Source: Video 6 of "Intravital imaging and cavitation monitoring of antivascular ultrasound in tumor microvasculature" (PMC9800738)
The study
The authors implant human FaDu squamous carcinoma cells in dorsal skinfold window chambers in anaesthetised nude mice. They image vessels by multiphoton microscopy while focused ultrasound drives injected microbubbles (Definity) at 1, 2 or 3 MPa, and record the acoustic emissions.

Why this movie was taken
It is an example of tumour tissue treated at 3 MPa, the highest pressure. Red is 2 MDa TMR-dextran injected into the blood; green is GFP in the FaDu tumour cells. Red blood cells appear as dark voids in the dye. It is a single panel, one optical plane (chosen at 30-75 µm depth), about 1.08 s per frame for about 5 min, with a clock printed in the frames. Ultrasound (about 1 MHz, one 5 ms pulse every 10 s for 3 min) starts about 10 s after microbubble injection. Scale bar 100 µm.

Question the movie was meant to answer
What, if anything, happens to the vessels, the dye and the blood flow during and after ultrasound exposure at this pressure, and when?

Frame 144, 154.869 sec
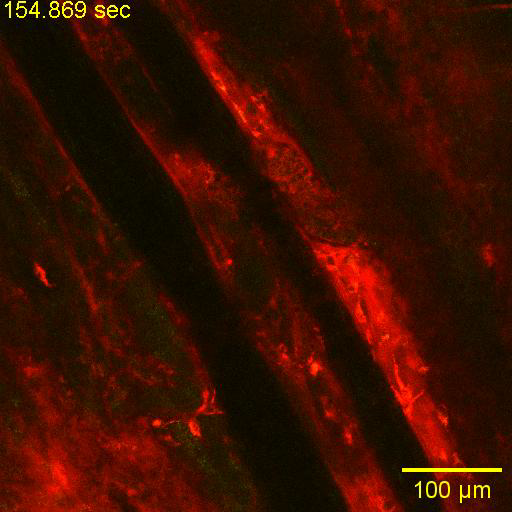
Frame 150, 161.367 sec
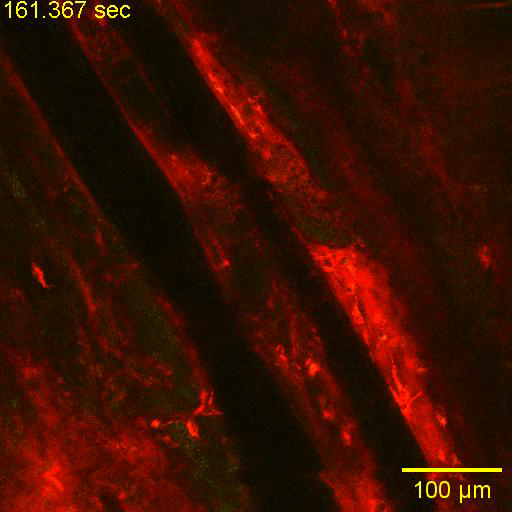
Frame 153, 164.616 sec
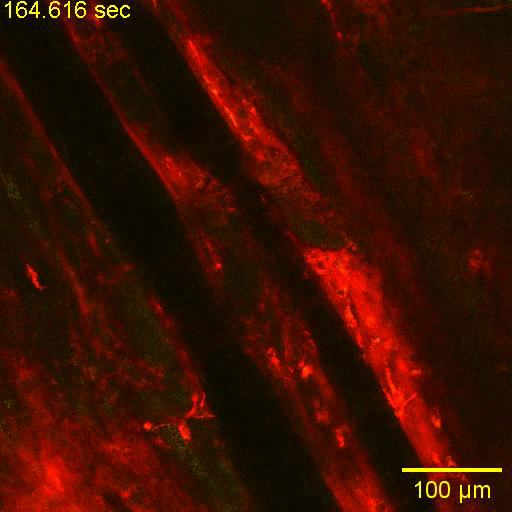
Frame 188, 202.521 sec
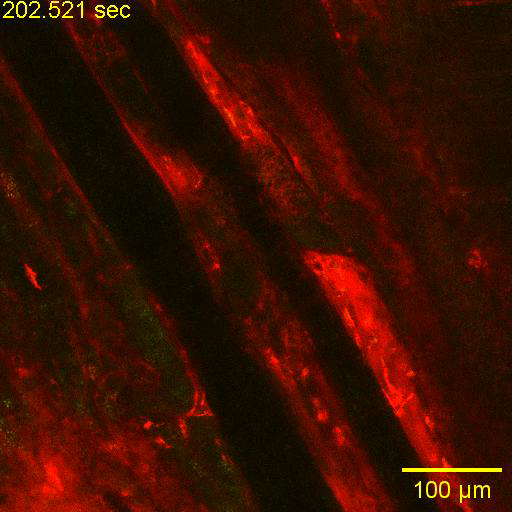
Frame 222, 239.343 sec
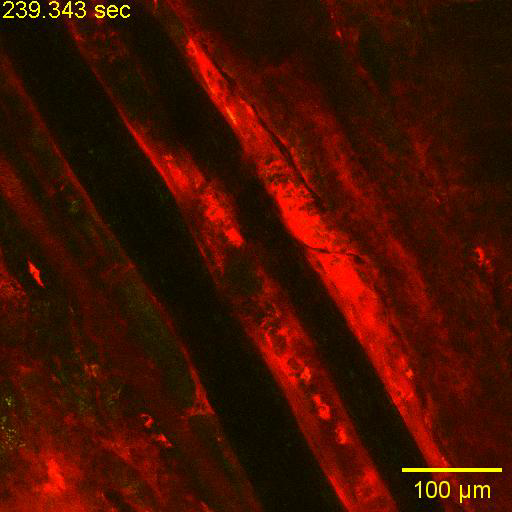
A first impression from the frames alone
Stalled blood restarts abruptly in two vessels shortly after the scheduled end of ultrasound. Seen: after more than two minutes of nearly fixed patterns, dextran floods upstream parts of two vessels separated by a dark band within roughly the same four seconds (about 203-207 s), while walls and perivascular cells stay put. By the schedule this is 10-20 s after the last pulse. Inference: a shared upstream feeder may have reopened, or repeated pulses may have been holding flow down through spasm, trapped bubbles or muscle compression. Near-simultaneous onset is harder to explain by separate clots dissolving. One movie cannot exclude coincidence or a systemic change in pressure.

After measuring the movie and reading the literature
Stopped tumour blood flow restarts after ultrasound ends
In one tumour movie, dye and blood cells suddenly re-enter a stalled stretch of vessel about 20 seconds after the last ultrasound pulse; the authors' own video caption already reports this recovery, and the cause cannot be told from the movie.

What cannot be tested comes first: the upstream vessel, arterial pressure, depth and the pulse log are not available, so the cause stays open. The event was seen once, in 1 of 6 movies examined.

The event itself is real. Beside the large vessel, a stalled zone brightens about fourfold between frames 187 and 193 (201-208 s), and a spot across the dark band roughly doubles between frames 189 and 191. All 11 spots measured in the refilled area rise within about 3 s. The mid patch then shimmers as moving blood does, its activity going from 0.41 to 1.66. Tissue landmarks barely move, the dark bands stay flat and no jolt occurs, so a focus shift or display change is unlikely.

The movie carries its own pulse clock. Ten whole-field jolts fit a 9.96 s period, and the last, at 181.9 s, is pulse 18 of 18. Reflow begins 19.5-23 s later.

Two parts of the first reading need correcting. Stasis built up between about 60 and 125 s, and the dark partition gap deepened only at about 152-163 s, so 'more than two minutes' is too long. The outer lumen also regained some motion at about 172 s, while pulses continued.

The shared-feeder idea is favoured but not shown. A dim arc of brightening joins the two spots around the dark band, and no such link appears in 0 of 4 control windows. Against it, the arc breaks into three pieces at a stricter cut, and the lower mid vessel rises about one frame before it. So the spots may or may not be one channel.

The idea that pulses held flow down is weak. None of the 5 other movies repeats the event; Video S2, at the same pressure, shows no recovery, and Video S1 refills during pulsing. Spasm or compression relaxing, or an upstream plug clearing, would look the same here.

The headline is already in print. The caption of this movie says flow begins to recover in some shut-down vessels at the end of sonication, about 3 min 10 s. The paper also counts recovered vessels and suggests deformation or vasoconstriction for transient shutdown. A review cites flow returning 5 to 30 min after similar treatments. What is added is the lag and the possible connection, in one movie: detail, not a new phenomenon.

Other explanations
1) Pulses were holding flow down and their end released it. For: reflow 19.5-23 s after the last pulse, longer than one pulse interval. Against: 0 of 5 other movies repeat it; the outer lumen partly restarts during pulsing; S1 refills during pulsing; S2 does not recover. 0.15, not excluded.
2) Depth shift brings flowing lumen into plane. For: slow deformation continues to the end (5 px from frame 201 to 277). Against: ≤0.75 px at the event, landmarks kept, no jolt at 201-206 s. 0.08.
3) A plug or gas bubble clears in a shared segment. For: abrupt onset, dark gap from 152-163 s. Against: no discrete plug seen moving. 0.3; compatible with a common feed.
4) Fresh leak. Against: sustained fluctuation with cell texture in the old lumen outline. 0.05.
5) Systemic pressure rise. For: outer lumen recovers gradually from about 205 to 299 s. Untestable; 0.15.
These overlap and do not sum to one.

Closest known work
PMC9800738 (source, opened) is nearest: same event, same movie, reported as recovery at the end of sonication. Left as new: only the 19.5-23 s lag after the last pulse and the dim connecting arc, in one movie. PMC10405856 (review, opened): temporary flow reduction with restoration within 5 to 30 min, no obvious structural change, vasospasm suggested; differs in being whole-tumour perfusion over minutes. PMC10945333 (same group, chick membrane, opened): flow cessation after apparent clots that would 'then either recover or persist'; differs in tissue, and cessation was rare.

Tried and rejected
Block-wise restart counts: noise-limited, 74 blocks in S2 against 69 here, not used. Depth shift: disfavoured by registration and landmarks. Bleaching, scaling, saturation: bands flat, <2% saturated. Leak: disfavoured by ongoing fluctuation. My earlier claim that the arc switches on at the same moment as everything else and shows one channel: weakened by a check (three pieces at a stricter cut; lower mid vessel earlier by a frame). Searches for abrupt reflow seconds after the last pulse gave no closer match; not an exhaustive search.

